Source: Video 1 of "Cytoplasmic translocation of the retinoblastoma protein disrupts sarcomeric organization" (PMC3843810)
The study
The authors use cultured human skeletal muscle myotubes (HSMMs), multinucleated cells differentiated from myoblasts, to study how the inflammatory cytokine TNF-α affects muscle cells, and whether the retinoblastoma protein (Rb) has a part in it.

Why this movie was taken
It is the condition without TNF-α in a test of the myotubes' motor function; a companion movie shows TNF-α-treated myotubes. Per the methods, cells were pretreated with IFN-γ, moved to fresh serum-free medium in an electrode chamber and given electric pulse stimulation (EPS; 40 V/60 mm, 1 Hz, 10 ms pulses) for 2 days. Single panel, live cells, greyscale transmitted light (looks like phase contrast; the paper does not say), with no fluorescent marker mentioned. 20× objective, acquired at 15 frames per second, so 71 frames would be about 4.7 s if none were dropped. No clock or scale bar is visible in the frames supplied. When each pulse falls is not marked.

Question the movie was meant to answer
How do myotubes not treated with TNF-α behave during electrical stimulation; is there any movement, and if so, where and with what timing?

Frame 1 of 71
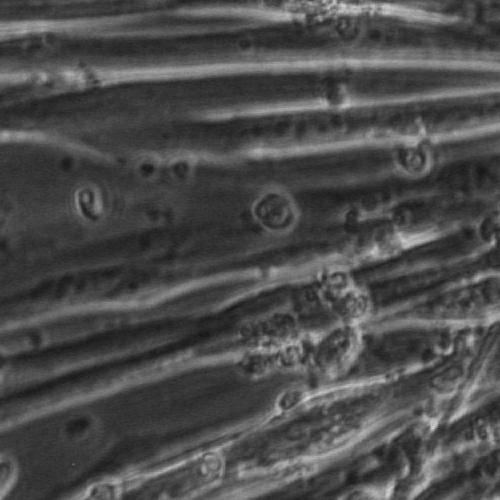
Human myotubes, each a syncytium formed when myoblasts fused end to end, lie here as long, roughly parallel cylinders; the optics reveal them by thickness, with bright edges along their flanks. Rounded cells and granular clumps sit on or between them, probably detached or dying cells and debris that two days of serum-free stimulation could leave behind. In the crowded lower corner, myotubes cross at steeper angles and may be mechanically coupled through shared attachments.

In skeletal muscle generally, a depolarising pulse opens voltage-gated sodium channels, the action potential reaches voltage sensors coupled to ryanodine receptors, and calcium released from the sarcoplasmic reticulum lets myosin pull on actin. Calcium pumps then clear the ion and the cell relaxes. A cultured myotube needs all of this plus assembled sarcomeres to twitch, and because its ends are anchored, shortening would appear as sliding of the surface and of anything attached to it. With 1 Hz pulses, working cells should twitch about once a second.

At this moment the myotubes are intact, elongated and aligned, consistent with differentiated cells not exposed to TNF-α. One frame cannot tell whether they are at rest or mid-twitch, and sarcomere striations are not resolved, so contractile competence remains untested.

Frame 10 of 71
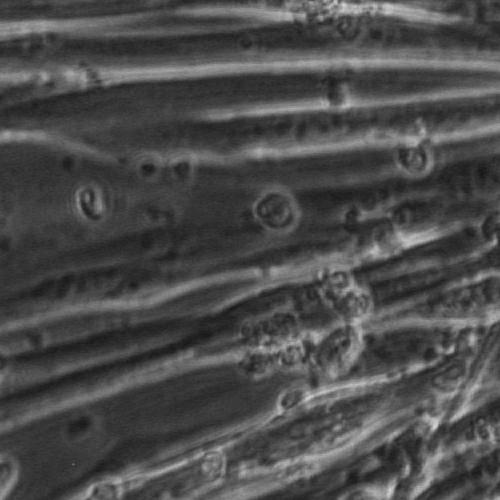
The myotubes are already contracting. Over these frames part of the sheet shortens and springs back about every 2.4 frames, nearly four times: contracted in frames 1, 6 and 8, relaxed in frames 2, 5 and 7. In the crowded lower corner the granules and small cells riding on the crossing myotubes slide along the axis by about 4% of the large round cell's diameter and return. The row of small cells between two myotubes beyond that round cell slides the opposite way at the same moment. Opposite, synchronous motion in neighbours cannot come from dish drift or vibration; it needs cells pulling against their anchorage. The topmost myotubes and the elongated round cell on the flat area hardly move.

Such a rapid pull and release is what calcium release, myosin pulling and calcium reuptake should give, though calcium is not imaged. At the nominal 15 frames per second the rate would be about six beats a second. If each beat answers one 1 Hz pulse, which seems more likely, the frames lie about 0.42 s apart. A much slower one-way shift, shared by the whole field, is probably drift.

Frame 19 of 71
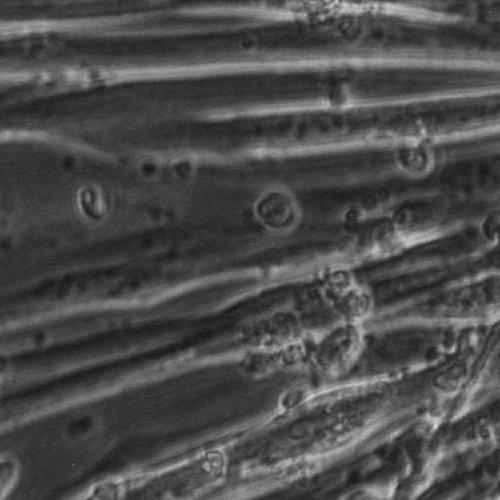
The myotubes keep beating at the same pace, about 3.8 contractions in nine frames, for example contracted in frames 13 and 15 and relaxed in frames 12, 14 and 19. Frame 19 catches them at rest. The row of small cells and the granular lower myotubes again move in opposite directions along the axis, while the topmost myotubes stay still.

The clustered small cells in the middle of the sheet also move with each beat, but across the myotube axis, toward the lower myotubes. The cluster is therefore probably a passenger, tugged sideways by contracting neighbours to which it is attached, rather than carried by shortening of the myotube directly beneath it. Cell outlines soften most as the pull begins and are crisp at rest, as expected if shortening is faster than relaxation: myosin engages quickly once calcium rises, whereas relaxation waits for calcium to be pumped back. The regular return to the same resting position shows that relaxation is complete between beats. The slow common shift along the axis continues underneath and fits drift.

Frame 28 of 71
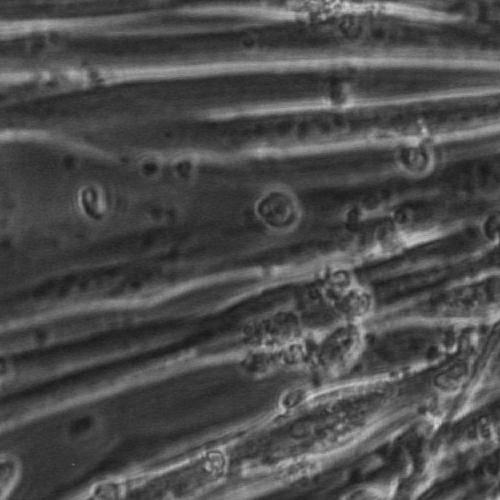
The beat continues without a break: the myotubes are contracted in frames 20, 25 and 27 and back near rest in frames 21, 26 and 28. The clustered small cells in the middle of the sheet are pulled toward the lower myotubes and spring back each time, by about 3% of the large round cell's diameter, so what looks like an abrupt local pull here is one beat of a repeating cycle. The large round cell makes a smaller excursion in the same rhythm, whereas the elongated round cell farther along the flat area stays put.

This gradient suggests that contraction is generated in certain myotubes and spreads passively through attachments, weakening with distance. One tapered myotube near the upper edge shows the active pattern clearly: both its flanks swing sideways together at each beat and return, most strongly toward one end, while the long myotube above it is motionless. Excitation or contractile maturity therefore probably differs between adjacent cells in the same electric field, although a still myotube could also be pulling nearly isometrically.

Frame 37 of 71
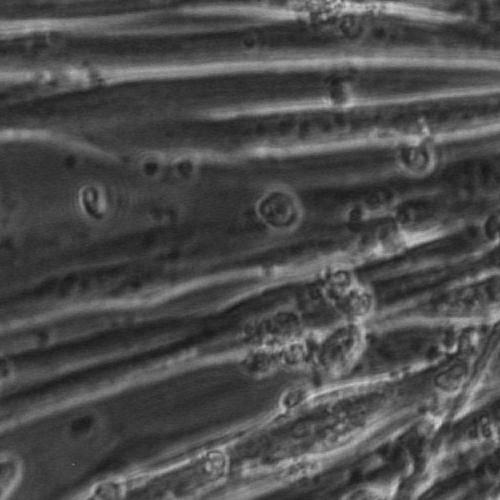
The myotubes go on contracting and relaxing at the same interval, contracted in frames 32 and 34, relaxed in frames 28, 31 and 33, and partway through relaxation in frame 37. The cluster in the middle of the sheet recoils after every pull, and the granules on the lower myotubes slide and return as before.

The size of the movement has not changed appreciably since the start. Each contraction therefore finds the cells reset: the membrane is excitable again, and enough calcium has probably returned to the sarcoplasmic reticulum for an equal release next time. There is no sign of one twitch building on the last, nor of progressive shortening, so the cells are twitching rather than going into a fused contraction or contracture. In engineered human muscle, raising the stimulation rate fuses twitches into a stronger tetanus (PMC4337710). The clean relaxation here is thus easier to reconcile with about one beat per second than with the six or so that the nominal frame rate would imply.

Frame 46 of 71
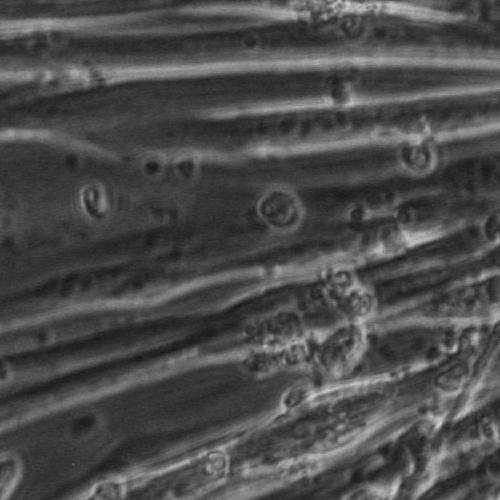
The myotubes remain rhythmically active, contracted in frames 39, 41 and 46 and relaxed in frames 38, 40 and 45. Frame 46 lies close to peak contraction: the lower myotubes' granules are drawn along their axis, the row of small cells is drawn the opposite way, and the middle cluster is tugged toward the lower myotubes. The regions that were still before, along the topmost myotubes and the far side of the flat area, are still now.

All the active myotubes reach their peak nearly together. A shared electrical pulse is the simplest explanation, because it excites separate cells at once without needing any signal to pass between them; myotubes that contracted spontaneously would be expected to keep their own rhythms unless they were coupled. The pulses are not marked, so pacing remains an inference from synchrony and regularity. The brief softening of cell outlines recurs with the beat and is strongest while the cells are moving fastest, so it reflects motion within a frame more than a change of focus.

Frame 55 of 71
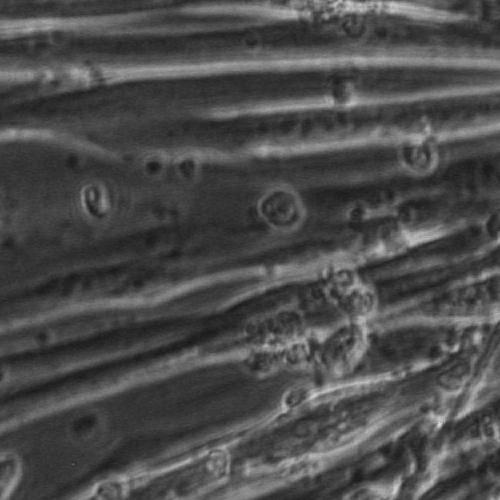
The myotubes keep the beat, contracted in frames 46, 51 and 53, relaxed in frames 47, 52 and 54, and starting to shorten again in frame 55. The clustered cells in the middle of the sheet do move differently from the lower myotubes, and the difference is real: they are tugged across the myotube axis, while granules on the lower myotubes slide along it. Cells sitting on a contracting myotube follow its shortening, whereas cells bridging between myotubes are probably dragged by whichever neighbour pulls harder.

The round cells show how unevenly this force travels. The large one is moved slightly at every beat, so the surface it rests on is connected to contracting cells; the elongated one is not moved measurably. The round cell beside the tapered myotube near the upper edge barely moves either, although that myotube's flank swings past it, so it probably rests on something else. The slow one-way shift, in contrast, is common to active and silent regions alike, which is why drift explains it and contraction does not.

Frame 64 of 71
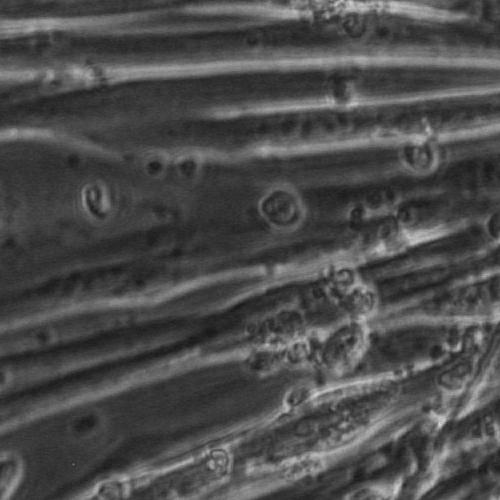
The myotubes continue to twitch, contracted in frames 58 and 60 and relaxed in frames 57, 59 and 64. Frame 64 shows them at rest, which is why granules and cell rims look crisper: nothing is moving while the frame is taken. The row of small cells, the lower myotubes and the tapered myotube near the upper edge move as far as they did at the start.

Several beats on, the response neither fades nor skips. Failure of excitation would appear as missed beats, and depletion of releasable calcium or of ATP as shrinking ones; neither is seen over this short stretch. Absence of TNF-α is therefore accompanied here by working excitation–contraction coupling in a good part of the field. Shortening is small, about 4% of the large round cell's diameter in the more mobile cells. Primary human myotubes are generally flat, firmly attached and poorer at contracting under electrical stimulation than mouse C2C12 myotubes (PMC6695424), so firm anchorage could well limit the movement here too.

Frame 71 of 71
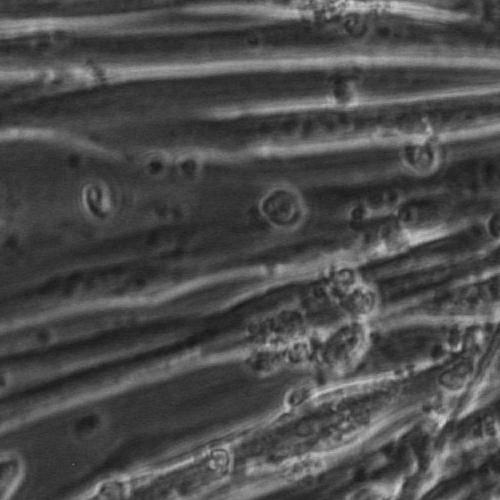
The myotubes are still beating as the movie ends. They are contracted in frames 65, 67 and 70, relaxed in frames 64 and 66, and close to rest in frame 71, so their intact look in the last frame is the pause between contractions. The middle cluster does not hold its place: it is pulled toward the lower myotubes and recoils at each beat, as before.

From the first frame to the last the cells complete 30 contractions, within the error of the count, without losing step. If each answers one 1 Hz pulse, the record covers about 30 s, and each twitch lasts about 0.4 s at half its height, leaving roughly half of every cycle for rest. The nominal 15 frames per second would instead squeeze the record into 4.7 s, with a beat that does not match the pulses. Frames so sparse relative to the beat catch only two or three moments of each contraction, so comparing distant frames hides it. These untreated myotubes therefore show both preserved shape and working, repeatable contraction.

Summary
Human myotubes are multinucleated cells that turn a depolarising pulse into force: an action potential triggers sarcoplasmic calcium release, myosin pulls on actin, and calcium reuptake lets the cell relax. Those molecular steps are known from other work and were not imaged here. Their mechanical output was: throughout the movie, a good part of this untreated sheet contracts and relaxes rhythmically, once every 2.37 frames, 30 times in 71 frames, without missing or weakening. The crossing lower myotubes slide along their axis, the row of small cells beyond the large round cell slides the opposite way, a tapered myotube near the upper edge swings sideways, and the clustered cells in the middle are tugged across the axis. The topmost myotubes and much of the flat area stay almost still. Excursions are small, up to about 4% of the large round cell's diameter in the cells that can be followed best.

Beneath the beat, the whole field shifts slowly one way along the axis, by about a sixth of that cell's diameter. A tiny speck, probably in the optics or camera, stays fixed while both active and silent cells share the shift, so this is probably stage or dish drift.

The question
Yes, the myotubes move, locally and with a strict rhythm. Consecutive frames show it (compare frames 5, 6, 7 and 8, or 25, 26, 27 and 28); widely spaced frames hide it because each catches a different point of the cycle. The active regions contract nearly together, shorten faster than they relax, and return to the same resting position each time. If each beat answers one 1 Hz pulse, the frames are about 0.42 s apart, the movie covers about 30 s, and a twitch lasts about 0.4 s at half height. At the nominal 15 frames per second the beat would be about 6.3 per second, which does not match the pulses. The exact count of 30 beats and the complete relaxation favour the first reading, but pulse times are unmarked. In the companion field with TNF-α, the same kind of local movement is about ten times smaller and close to the measurement noise. That agrees with a loss of contraction, but it is one field per condition, and the movies do not say which step fails or whether Rb is involved.

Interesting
1. Active and silent myotubes lie side by side in the same electric field. The silent ones may fail to reach threshold, have immature sarcomeres, or pull isometrically against firm anchorage. The patchiness is clear, its cause a guess. Calcium imaging with marked pulses, traction force measurement and sarcomeric α-actinin staining of the same field would separate these.

2. The active regions are nearly but perhaps not perfectly in step: the tapered upper myotube seems to peak slightly before, and the row of small cells slightly after, the lower myotubes, with a spread of about a tenth of a cycle. This could be different twitch speeds or the delay of a passively pulled, viscous attachment. My confidence is low; faster imaging with calcium would test it.

3. The clustered rounded cells ride along, tugged across the axis by neighbours. They could be unfused myoblasts or dying cells, and they are rhythmically strained whether or not they contract themselves. Their movement is clear, their identity a guess. Desmin, MyoD and cleaved caspase-3 staining, and blebbistatin to stop the pulling, would help.

